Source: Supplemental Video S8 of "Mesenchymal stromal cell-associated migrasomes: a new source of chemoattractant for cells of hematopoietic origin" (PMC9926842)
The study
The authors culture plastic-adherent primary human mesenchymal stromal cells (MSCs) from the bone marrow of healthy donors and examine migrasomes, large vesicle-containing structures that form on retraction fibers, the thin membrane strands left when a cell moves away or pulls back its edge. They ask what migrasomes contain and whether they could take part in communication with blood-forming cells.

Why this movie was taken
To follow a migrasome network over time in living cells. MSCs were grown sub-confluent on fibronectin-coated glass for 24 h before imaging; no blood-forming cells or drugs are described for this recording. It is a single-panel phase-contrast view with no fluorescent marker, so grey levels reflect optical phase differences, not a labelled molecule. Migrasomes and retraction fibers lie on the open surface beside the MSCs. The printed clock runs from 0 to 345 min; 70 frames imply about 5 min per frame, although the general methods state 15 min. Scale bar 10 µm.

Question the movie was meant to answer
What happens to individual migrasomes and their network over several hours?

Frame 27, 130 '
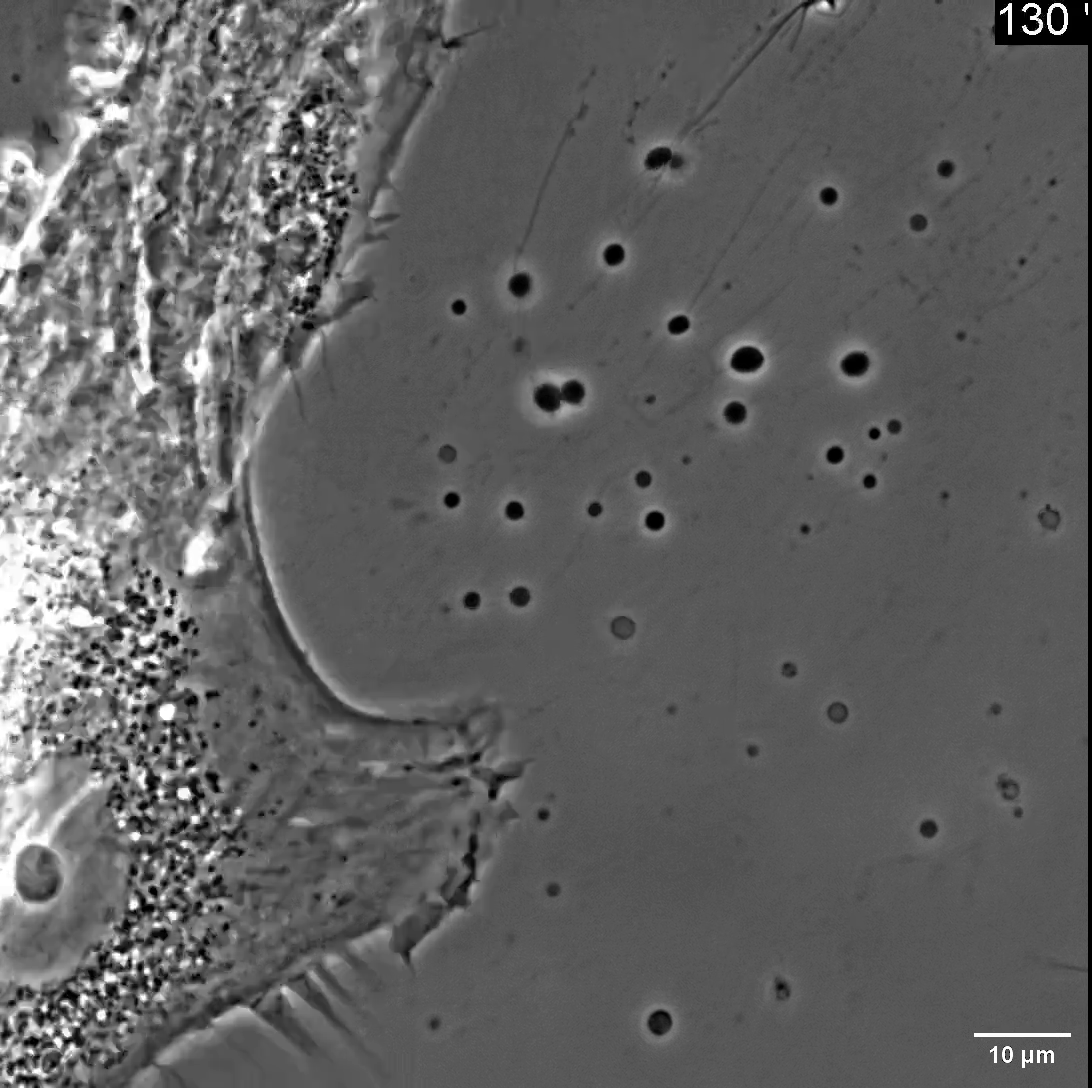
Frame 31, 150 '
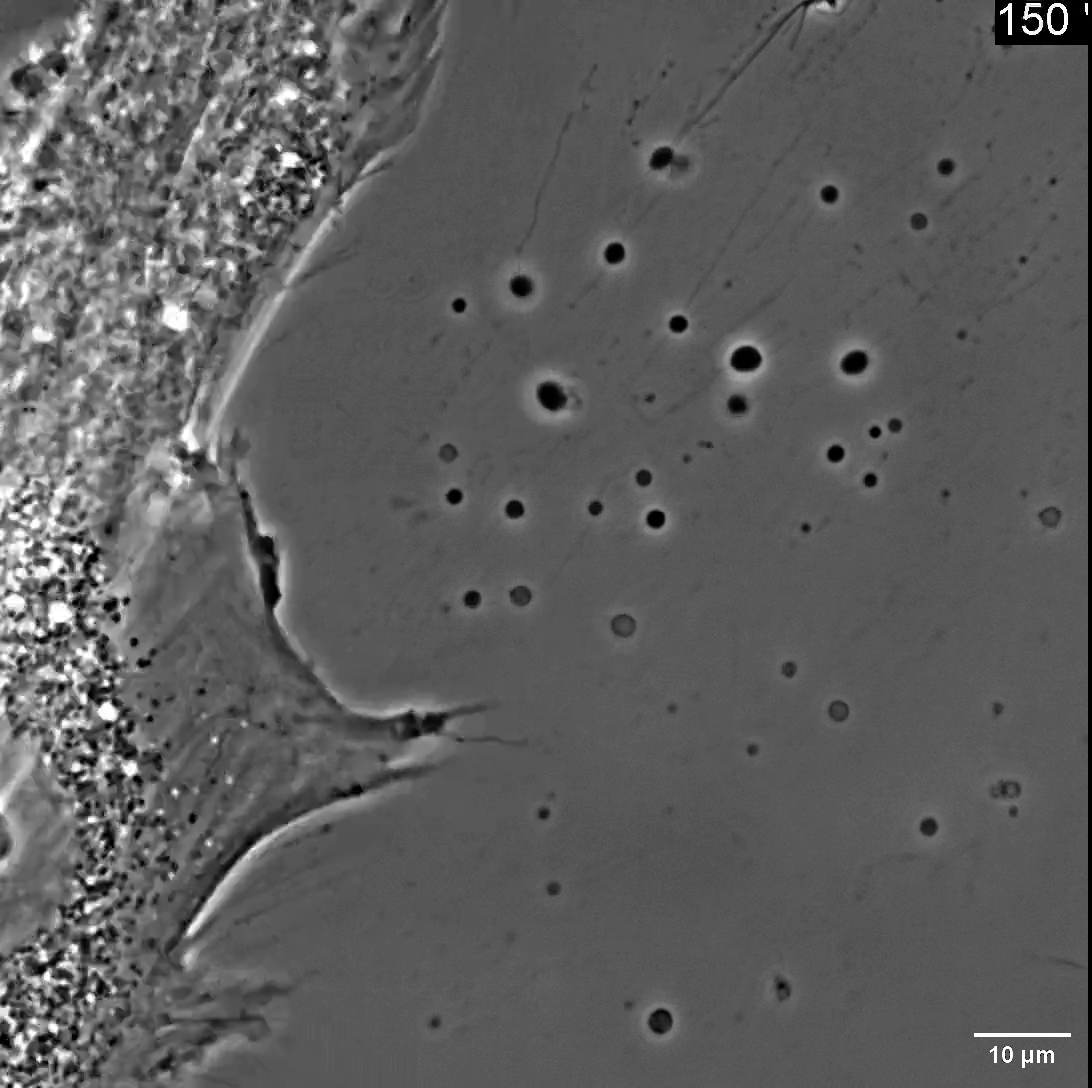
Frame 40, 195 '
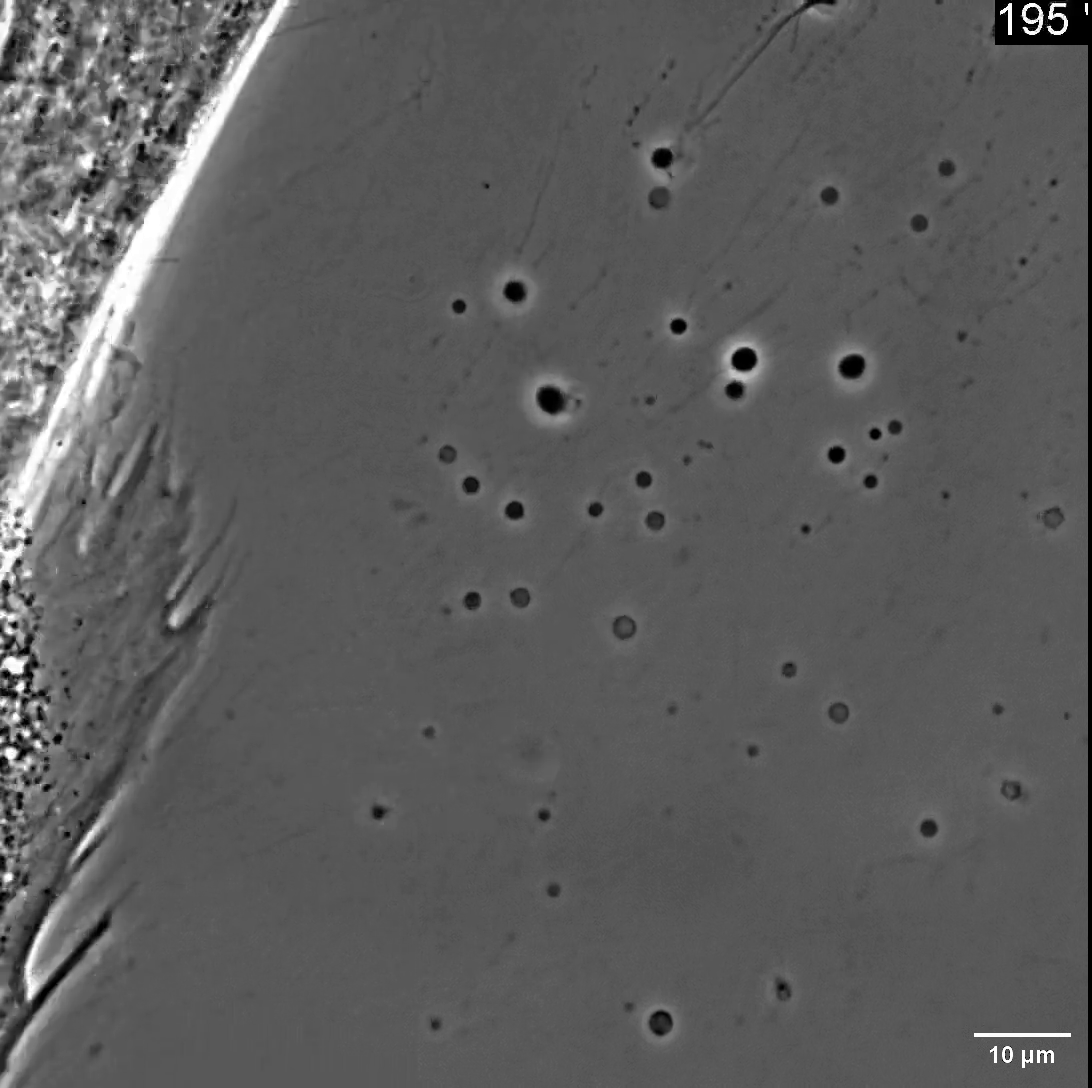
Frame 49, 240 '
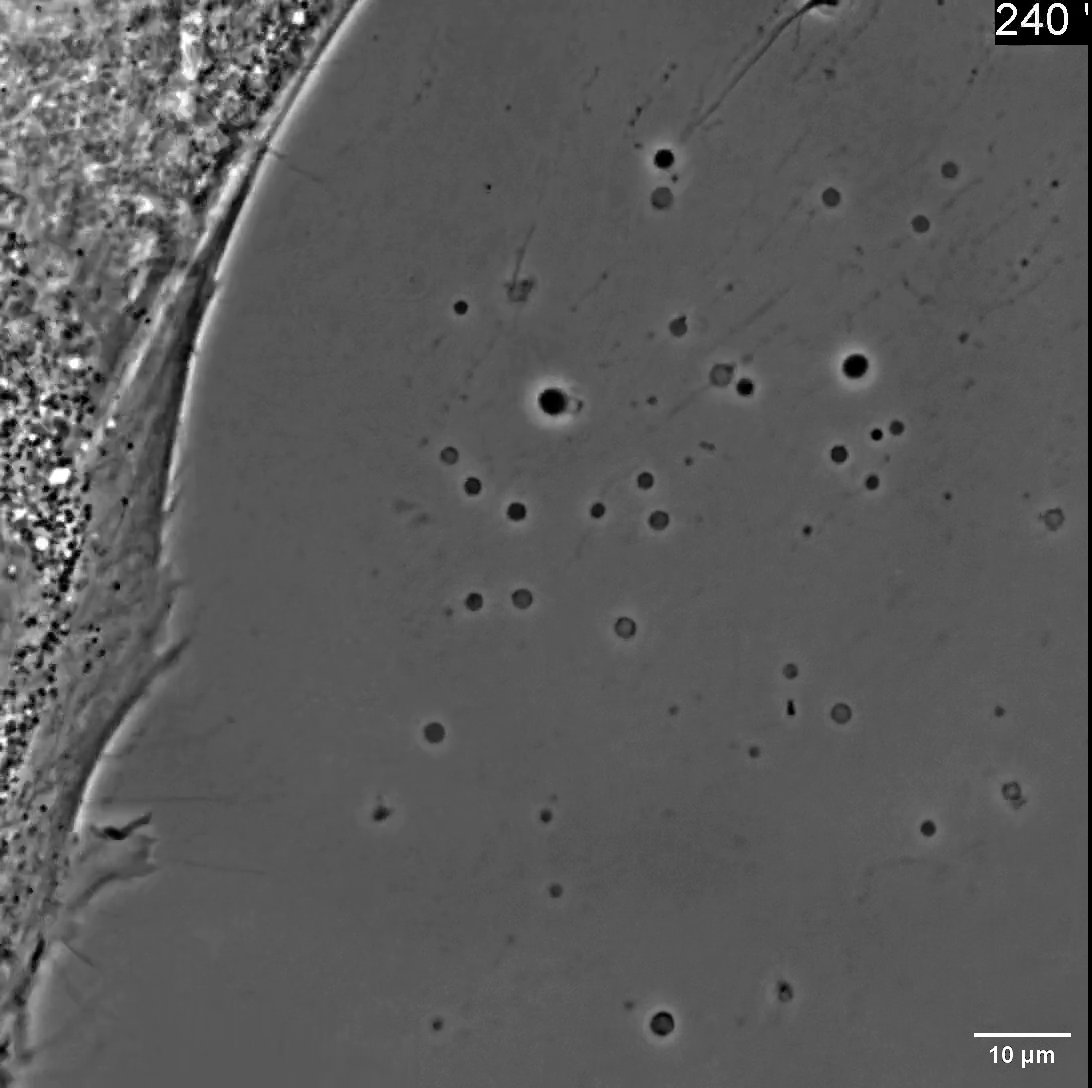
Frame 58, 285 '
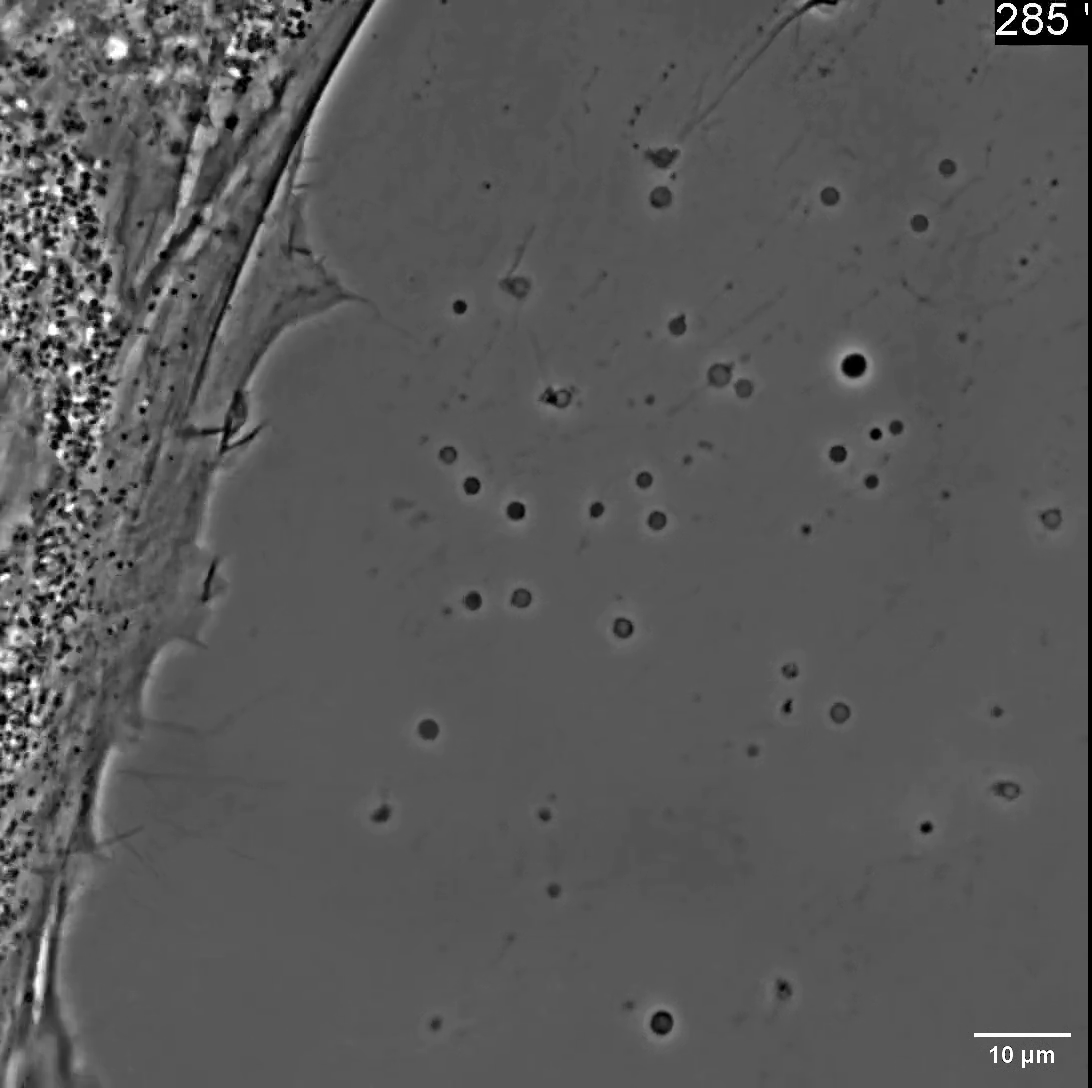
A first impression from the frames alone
A migrasome-sized body doubles its diameter without a visible fiber, then stops, and looks less dense than older migrasomes. Seen: a faint spot about 20 min after the tail left grows from about 1 to 2 µm by 225 min and then holds its size and position. It stays an evenly grey disc without the strong halo of the dense older bodies. Established: migrasome growth is usually described on retraction fibers, with tetraspanin-rich membrane and cytoplasmic inflow. Inference: doubling the diameter of a sphere needs about four times the membrane area, so either hidden membrane feeds it or a flat patch beads up. The low density suggests dilute content, as in osmotic swelling, rather than packed cytoplasm. Delayed swelling far from the cell would separate vesicle formation from transport by the parent cell.

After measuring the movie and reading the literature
A pale migrasome-like body grows after its cell left
In one movie a single round body appeared about six frames after a stem-cell tail had left that patch of glass, widened from about 1.1 to 2.0 micrometres over six frames and then nearly stopped, like an ordinary migrasome but with weak contrast for its final size.

When a stromal cell pulls in its edge it leaves thin membrane fibers, and rounded migrasomes grow on them. The question was whether one body in this movie grew with no fiber and in a dilute state. The tests that would settle this (membrane label, z-stack, quantitative phase, osmotic shift) cannot be run here, so the cause stays untested.

The event is real, but it is one body: 1 of 108 tracks. The lower cell's tail has left the site by frame 34. Six frames later a sharp round body is there, and over frames 40-46 it widens from 1.09 to 2.04 µm. It then holds that size to frame 62 and loses 5-10% by the end, unexplained. Both compact neighbours keep their size, so drift, focus and scaling do not account for it. No seed is detectable beforehand.

The growth itself is ordinary. In Video S1, 3 of 4 hand-picked bodies on visible fibers grow to about 2 µm in 4-7 frames and stay; the source describes this maturation. A fiber remnant lies about 3-8 µm from our body, so a hidden supply is plausible. Against that, a closed sphere would need about 30 µm of 100 nm fiber and about 5 µm is visible (inference).

Its final density is unusual. At 2.0-2.3 µm, detections in the young network have median contrast 86; this body has 44. Below about 1.6 µm, however, many peers are equally pale, so "pale from birth" is not shown. Its contrast matches 11 of 13 bodies after a sudden drop, a change the paper attributes to loss of membrane integrity.

Pure water entry does not fit. At constant mass, contrast should have nearly halved between frames 42 and 46; it went from 48 to 44 while integrated contrast rose 1.7-fold. Material was probably added roughly in proportion to area. Phase contrast is nonlinear and the file lossy, so this is an argument, not a measurement.

A settled floater remains possible: one passes nearby in the onset frame. The single clear settler arrived at full size and did not grow. A blistering membrane patch is the other live rival.

The nearest paper opened describes fiber swellings that mature with tetraspanin; fast hypotonic bulges are also known. What is left is one pale body with no fiber visible at it: a new case of a known kind. Rates in minutes are unsafe, because movie, Fig. 5C and Methods imply 5, 10 and 15 min per frame.

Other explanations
1. Floating vesicle lands, then spreads or swells (about 22%). For: out-of-focus floaters cross the field, one about 100 px away in frame 40 itself, the onset frame; no seed before onset. Against: it appears small and sharp and its integrated contrast rises. The 1 clear settler, at x788 y706 from frame 41, arrived at full size (1.33 µm, contrast 82) and did not grow. One control is thin.

2. Flat membrane patch left by the tail rounding up or blistering (about 17%). For: steady contrast with rising area, even disc, and the membrane shortfall from visible fiber. Against: no patch above background in frames 34-39, but a patch one or two bilayers thick would not show.

3. Pure osmotic swelling at fixed dry mass (about 4%). For: pale at full size. Against: contrast does not fall as predicted, and 2 of 2 neighbours do not swell. Not formally excluded without quantitative phase.

4. Focus or display artefact (about 2%). Against: sharp from onset, neighbours' size constant, ordered growth over 7 frames, then near-stable for 24.

A z-stack, a membrane dye, interference reflection and an osmotic shift are the tests needed to separate these. None can be run on this material.

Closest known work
PMC9950420 (nearest; opened, passages): two-stage biogenesis; swellings form on retraction fibers and grow to several µm as TSPAN4 arrives. Same: growth from a small body, then stability. Differs: fluorescent, on fibers, no phase density. Left as new: one body growing with no fiber visible at it and staying pale at full size.

PMC11900186 (opened, passages): hypotonic or tension-driven bulges, mostly at fiber junctions, within tens of seconds, gone after 3-5 min. Same: water or tension can bulge fibers. Differs: much faster, transient, on visible fibers.

PMC7617726 (opened, passages): review; fibers degrade, migrasomes persist for hours and rupture. It cites Yoshikawa 2024 on osmotic stress inducing migrasome-like vesicles; my search did not return that paper, so it is unread and may be close.

PMC11473597 (opened, passages): review; migrasomes take hours to develop at fiber tips or junctions; retractosomes from broken fibers are 50-250 nm, far smaller.

PMC9926842 (source, opened): growth on fibers and loss of phase contrast, reported as separate events.

Searches 31-33 returned no phase or holographic density study of migrasomes and no pale fiberless growth; only open papers are covered.

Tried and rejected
First measurements used wrong coordinates (panel label offset) and found nothing; discarded and repeated, where the visible body was recovered. A faint seed in frames 34-39 looked real by eye but is not above background. A second late pale object at x829 y70 (from frame 46) is an irregular clump that appears within about a frame and does not grow as a disc. Area-linear growth as a mechanism signature: the fits do not differ enough. Net contrast over a wide disc: not used, because the halo cancels it. "Pale from birth": withdrawn, since small peers are often equally pale.

